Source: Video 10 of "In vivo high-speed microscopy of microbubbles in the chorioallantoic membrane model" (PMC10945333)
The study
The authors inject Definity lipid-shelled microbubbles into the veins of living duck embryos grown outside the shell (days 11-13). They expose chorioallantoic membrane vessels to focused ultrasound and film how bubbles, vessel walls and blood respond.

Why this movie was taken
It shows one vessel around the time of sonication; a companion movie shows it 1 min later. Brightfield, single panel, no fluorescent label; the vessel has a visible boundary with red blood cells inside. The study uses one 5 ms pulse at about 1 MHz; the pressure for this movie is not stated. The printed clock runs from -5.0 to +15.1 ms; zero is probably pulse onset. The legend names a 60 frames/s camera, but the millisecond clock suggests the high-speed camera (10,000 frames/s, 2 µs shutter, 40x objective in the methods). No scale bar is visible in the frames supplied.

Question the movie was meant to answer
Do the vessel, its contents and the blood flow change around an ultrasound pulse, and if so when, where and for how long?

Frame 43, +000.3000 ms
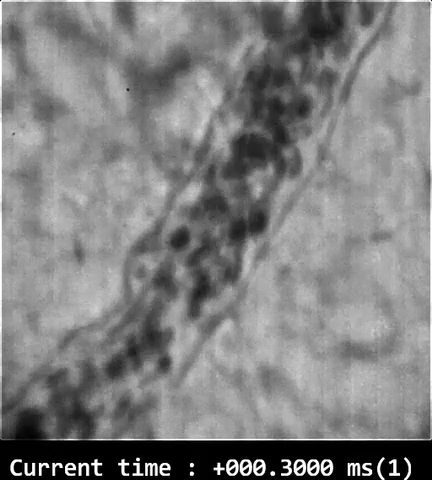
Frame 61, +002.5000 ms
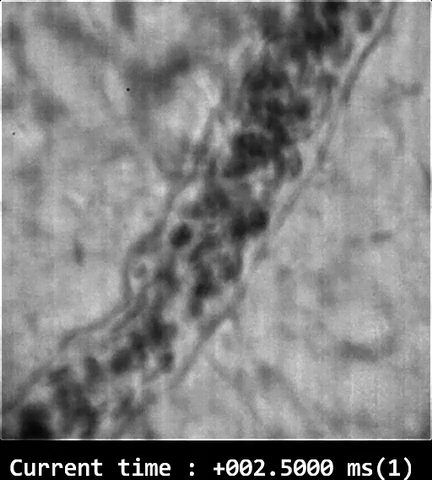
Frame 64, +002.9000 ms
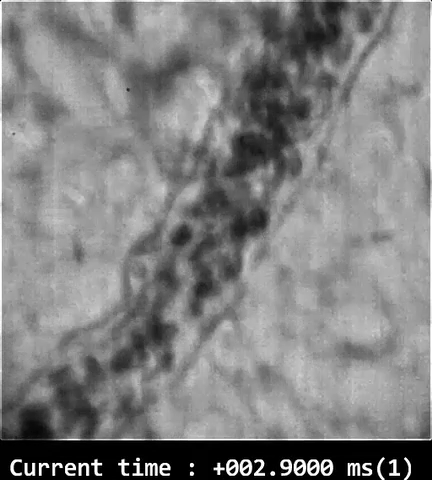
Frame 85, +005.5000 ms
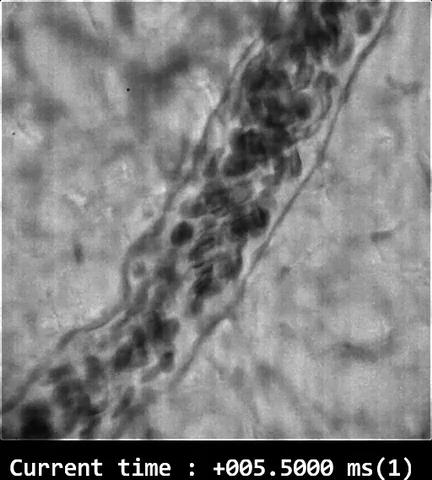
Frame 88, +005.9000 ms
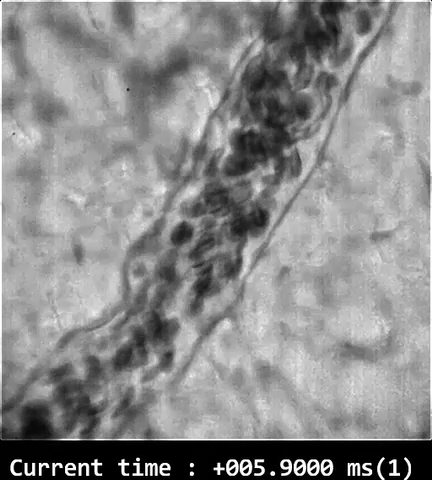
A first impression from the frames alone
Red cells pack into dark clusters within a fraction of a millisecond and stay packed after the pulse. At the probable pulse onset, separately resolved upper-lumen red cells with plasma gaps become dark, crowded groups. The groups remain dark and close-packed after focus returns at about 5 ms and up to 15.1 ms, so defocus alone does not explain them. They later lag behind the rest of the column but are not stuck. The companion movie 1 min later shows a dense dark mass in the upper lumen. Coagulation cannot act in under a millisecond, so the first packing is presumably mechanical. It may be a nidus that raises local haematocrit and slows flow before thrombocytes and fibrin act. That causal link is a guess.

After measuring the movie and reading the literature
Red cells drawn together as ultrasound starts
In one filmed vessel, red cells in one stretch are rearranged within about a tenth of a millisecond of the ultrasound pulse starting and that stretch stays darker for at least 15 ms; the paper already reports that active bubbles pull red cells in, and whether this starts the clot seen a minute later was not tested.

What could not be tested comes first. No bubble is resolved in frames 40-42, no movie of ultrasound without bubbles was identified, cells could not be counted, and nothing was filmed between 15 ms and one minute. The cause of the packing is therefore inferred, and its role in clotting is untested.

What is seen, in one pulse in one vessel, is an abrupt rearrangement of the red cells in the upper lumen between frames 40 and 41. Optical density in the top 100 rows rises from 0.60 (SD 0.01 before the pulse) to 0.69 by frame 43, 0.74 by about 2 ms, and is 0.754 at 15.1 ms. So about half of the darkening is sub-millisecond and the rest is slower. Defocus is present but refocusing changes the value by only 0.008. The first reader's account needs narrowing: a dense group already lay just below this stretch, the adjoining stretch became lighter at onset, and whole-segment density fell slightly before ending 3-4% up. This is redistribution, and tilted or overlapping cells may supply part of it.

Motion points to a local sink. Before the pulse all rows drift upward together. After onset the lower column surges upward while the topmost row, then three rows, move the other way until about 2.4 ms; afterwards all move upward, slower at the top. A plain shift of the column predicts 0.58-0.61, not 0.70-0.75. The paper reports that red cells are drawn to the bubble in all activation cases and plots it in Figure 5.

The other movies limit the claim. The full pattern was found in 0 of 3 other onset movies measured. Video 12 shows inward motion, but its upper site lightens first and darkens over milliseconds; Video 3 darkens widely with calibre change; Video 1 shows mainly a brief spot. Inward motion was present in 2 of 2 movies tracked.

For the clot, registering the one-minute movie puts the sink inside the later dark mass, near the star in Figure S8A, but the fit is weak: 0.346 against 0.16-0.22 for flipped controls at one scale, nearly equal at another, and no advantage as z-scores. The paper's Video 2 legend already places a clot at a disruption site. A bubble that gathers cells and injures the wall at the same spot would give the same result. PMC9800738 reports rare, late red-cell clots near disruption.

What remains new is small: the measured persistence of local darkening in this one vessel. Continuous filming from onset to clot, with bubble-free and anticoagulant controls, would test the nidus idea.

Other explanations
1. Reorientation or depth overlap of flat oval cells, without many more cells: about 25% as main cause, likely a contributor. For: total OD is nearly unchanged, the pattern changes within one frame, cells leave the right-wall side for the centre-left. Against: inward motion and loss of OD below.
2. Plain flow shift bringing a dense stretch into view: about 4%. A 20-30 px shift predicts top OD 0.58-0.61, observed 0.70-0.75; the top end moves the other way. The upper profile in fact correlates best with the unshifted pre-pulse profile (r 0.5-0.6), which also does not fit a shift.
3. Defocus alone: about 3%. Refocus changes top OD by 0.008.
4. Standing-wave banding: below 2%. Half-wavelength at 1 MHz is about 0.75 mm (established knowledge); search found no open paper.
5. Coagulation as cause of the first packing: below 1%, too fast (established knowledge).
For the later clot: bubble injury of the wall at the same place explains co-location equally well and was not tested.

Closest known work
PMC10945333 (source; passages opened): same inward pull of RBCs, same clot, and in Video 2 a clot at the disruption site. What is left: the lasting local density change in this vessel, and its timing.
PMC9800738 (passages opened), the nearest other paper: mouse tumours; red-cell clots near focal disruption, late, slow and rare (6.8% at 3 MPa); red cells move towards then away from a node. Differs: no sub-millisecond view, no initial packing in the passages read.
PMC10405856 (review; passages opened): vascular shutdown and RBC leakage; no onset packing in the passages read.
PMC11798480 (not opened; seen): bubbles in brain-slice microvessels.
Five searches gave nothing nearer; limited to open papers.

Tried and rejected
Whole-lumen OD (+3% by frame 84) was uninformative, so axial segments were used. Template tracking across 40 to 41 in the upper lumen was incoherent and not used as displacement. Frames with brightness jumps at clock gaps (8-10, 35-36, 62-63, 115-116 and others) were not used in the comparisons. Small-patch registration was inconsistent; masked whole-background registration favours the true pair in raw correlation at the coarse scale only, and not as z-score. Pre-pulse motion in Video 12 read as zero, so either flow is very slow or the tracker locked on static walls; some of its first-frame matches are weak (r 0.62-0.8). Regions in the other movies were rectangles placed by eye, with no straightening and no separate control for calibre change.

